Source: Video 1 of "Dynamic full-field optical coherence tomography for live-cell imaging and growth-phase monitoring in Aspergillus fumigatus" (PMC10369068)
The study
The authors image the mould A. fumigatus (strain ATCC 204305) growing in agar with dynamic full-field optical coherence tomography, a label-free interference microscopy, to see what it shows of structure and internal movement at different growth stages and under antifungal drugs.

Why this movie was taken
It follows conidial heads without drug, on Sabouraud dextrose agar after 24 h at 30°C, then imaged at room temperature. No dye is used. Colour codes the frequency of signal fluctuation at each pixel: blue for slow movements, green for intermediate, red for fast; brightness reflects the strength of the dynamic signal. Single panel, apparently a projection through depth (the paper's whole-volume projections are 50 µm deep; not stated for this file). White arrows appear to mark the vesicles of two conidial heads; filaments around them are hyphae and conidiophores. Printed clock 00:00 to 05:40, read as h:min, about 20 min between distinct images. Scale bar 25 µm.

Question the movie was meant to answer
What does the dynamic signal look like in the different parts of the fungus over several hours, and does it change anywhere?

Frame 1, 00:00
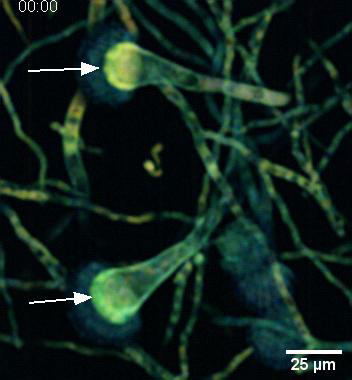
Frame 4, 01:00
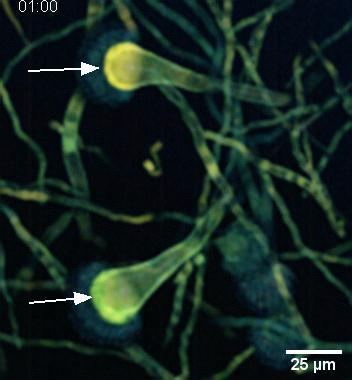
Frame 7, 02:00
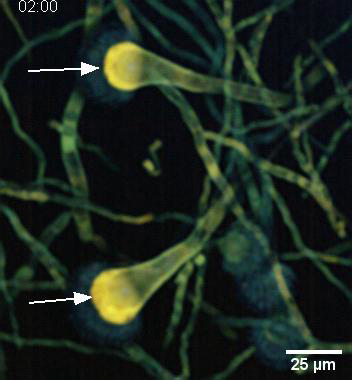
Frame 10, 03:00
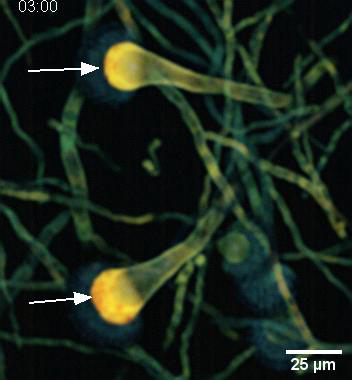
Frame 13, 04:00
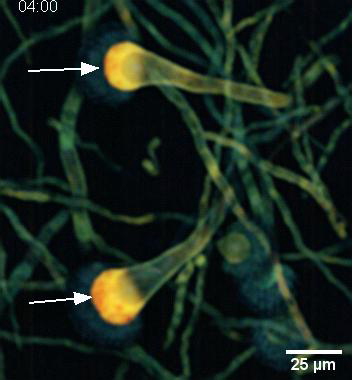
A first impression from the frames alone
The heads follow the same slow-to-fast sequence out of step, and their order reverses. Seen: the upper vesicle shifts to faster fluctuations within the first 40-60 min, while the lower makes the same shift mainly between 01:20 and 02:20. The lower then reaches the fastest state first, at about 02:20-03:00, and the upper dome follows around 04:00-05:00. Vesicle outlines barely change. Established knowledge: moving from 30°C to room temperature would by itself be expected to slow most motion. Inference: a shared imaging drift would not produce staggered, crossing courses, so each head appears to have its own timing. This could be a developmental programme. It could instead be a stress response in which large-scale ordered transport gives way to faster, more random motion or smaller scatterers, so 'faster' need not mean 'healthier'.

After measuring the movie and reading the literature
Two fungal heads speed up at different rates
In one pair of neighbouring spore-bearing heads of a mould, the flickering signal shifted from slower to faster over about six hours, and the head that started slower overtook the other after about 110 minutes; why is untested.

A conidial head of Aspergillus is a swollen vesicle on a stalk, ringed by spore-producing cells. In this label-free movie two marked vesicles turn from green (intermediate fluctuation) to orange (fast) over 5 h 40 min. The first reader said they follow one course out of step and that their order reverses.

The tests that would settle the cause could not be run: raw spectra, more heads, unsmoothed images, temperature or light controls. What follows concerns one pair, in one movie of 18 distinct images.

The reversal is there. The upper vesicle starts redder (R/G 0.79 against 0.58), ends less red (1.20 against 1.38) and is passed near 109 min, in 6 of 6 overlapping regions. Of three head pairs in the field, only this one crosses. A single common scaling per channel cannot reverse whole-vesicle raw red, which does reverse.

Several measurements narrow it. In the first hour both heads redden equally (0.15 and 0.18), so the upper was ahead from the start and did not lead; the lower then gains 0.30 in the second hour against 0.07. Hyphae in the lower field also start less red and catch up by 140 min; allowing for this removes about two thirds of the starting gap, though the order still reverses. Dome raw red ends equal near the display ceiling, and the rear parts end almost equal. Background and hyphae redden near 120-160 min, as the lower head jumps. So the heads differ in rate, but one sequence shifted in time is not shown.

Timing is blurred. The paper's Figure 3B shows a dip at 60 min and a jump at 80-100 min for the lower head, absent from the movie and matched if the plotted points are blurred by about 1.5 frames.

A brightness measure agrees: stalk signal near the head halves at 155-172 min in the lower and 268-275 min in the upper, with a smaller lag farther out. This is an association in two heads.

The slow-to-fast shift is the paper's own result, plotted for the lower head. Figure 2 shows both heads, so the reversal is visible but undescribed. Video 2's mature head also reddens, amid reddening hyphae; Video 3's young head stays mostly green. Neither can test crossing.

Seen: a different rate in two heads. Untested: why. Maturation with stalk vacuolation is my first guess (about 50%), stress next (about 35%). Neighbouring Aspergillus hyphae are known to behave independently, so this is a modest new case.

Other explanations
1) Common colour rescaling. For: background R/G swings 0.3 to 0.8-0.9 and back; hyphae rise 0.49 to 0.65 at 120-160 min then fall, at the time of the lower head's jump; backgrounds in Videos 2 and 3 jump to blue. Against: one common increasing scaling per channel cannot reverse whole-vesicle raw red, which reverses. This assumes that scaling is common to the image; per-slice scaling before projection is not excluded, though both heads lie in the same shallow slices of Figure 1. As whole cause about 8%; it does explain part of the absolute reddening.
2) Regional drift of colour balance (tilt, focus, illumination). For: lower-field hyphae gain more (0.42 to 0.68, against 0.53 to 0.67), and correcting for it shrinks the 0-min gap by about two thirds. Against: hyphae match from 140 min while the heads' ratio still goes 1.08 to 1.15. As whole cause about 12%.
3) Depth projection and a changing vacuole alter which layers are averaged. Figure 1 slices checked by eye only. About 15% as main cause of the timing difference (this overlaps a biological change).
4) Stress or light response rather than development: about 35%, untested. The authors stopped illumination between acquisitions. Both heads shared light and temperature, so differing sensitivity would be needed.
5) 'Less ordered, faster motion': untestable; bandwidth is not in an RGB-binned image.

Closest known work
Nearest: PMC10369068 (source, opened). Same heads, same slow-to-fast shift, one head plotted, both pictured. Left as new: only the head-to-head comparison, the reversal, and the earlier stalk clearing in the lower head.
PMC7429964 (opened, passages): retinal organoids; neighbouring cells with different dynamics over 3 h, fast activity before disappearance read as possible apoptosis; warns that successive acquisitions can give different colour maps. Same kind of heterogeneity and ambiguity, different organism.
PMC6972715 (opened, passages): neighbouring Aspergillus hyphae differ in activity, maintained by septal plugging; gene expression in hyphae, not motion in heads.
PMC11595662 (opened, passages): dynamic transmission tomography of A. fumigatus and A. niger; no dynamic signal in A. niger vesicles, which differs from this movie; no head time course in the passages read.
PMC12642996 (opened, passages): dynamic OCT guide; mean frequency can pick up drifting material.
PMC4758643 (not opened, abstract opening only): reactive oxygen species in A. fumigatus vesicles; a lead.
The authors' 2022 paper was not found, so not checked.

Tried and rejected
Repeat frames as replicates: identical copies. Upper leads the early shift: equal gain in 0-60 min. Saturation as cause of the crossing: negligible clipping before 160 min; it does limit late red comparisons. Upper head relative to all hyphae: 1.63, 1.78 (40 min), 1.56 (120), 1.95 (280), 1.75 (340), so its own course is insecure; lower 1.19 to 2.19 (280) then 2.02 (340). Third head as a second crossing: it crosses neither. Temporal noise correlation as proof of smoothing: lag-1 0.47 against 0.19-0.21 in the other movies, but adjacent-difference correlation (-0.36 against -0.43 to -0.45) does not show a clean moving average, probably because of compression noise; the Figure 3B comparison was used instead, read by eye. Video 2 head as clean replicate: weakened by changing background and reddening hyphae.

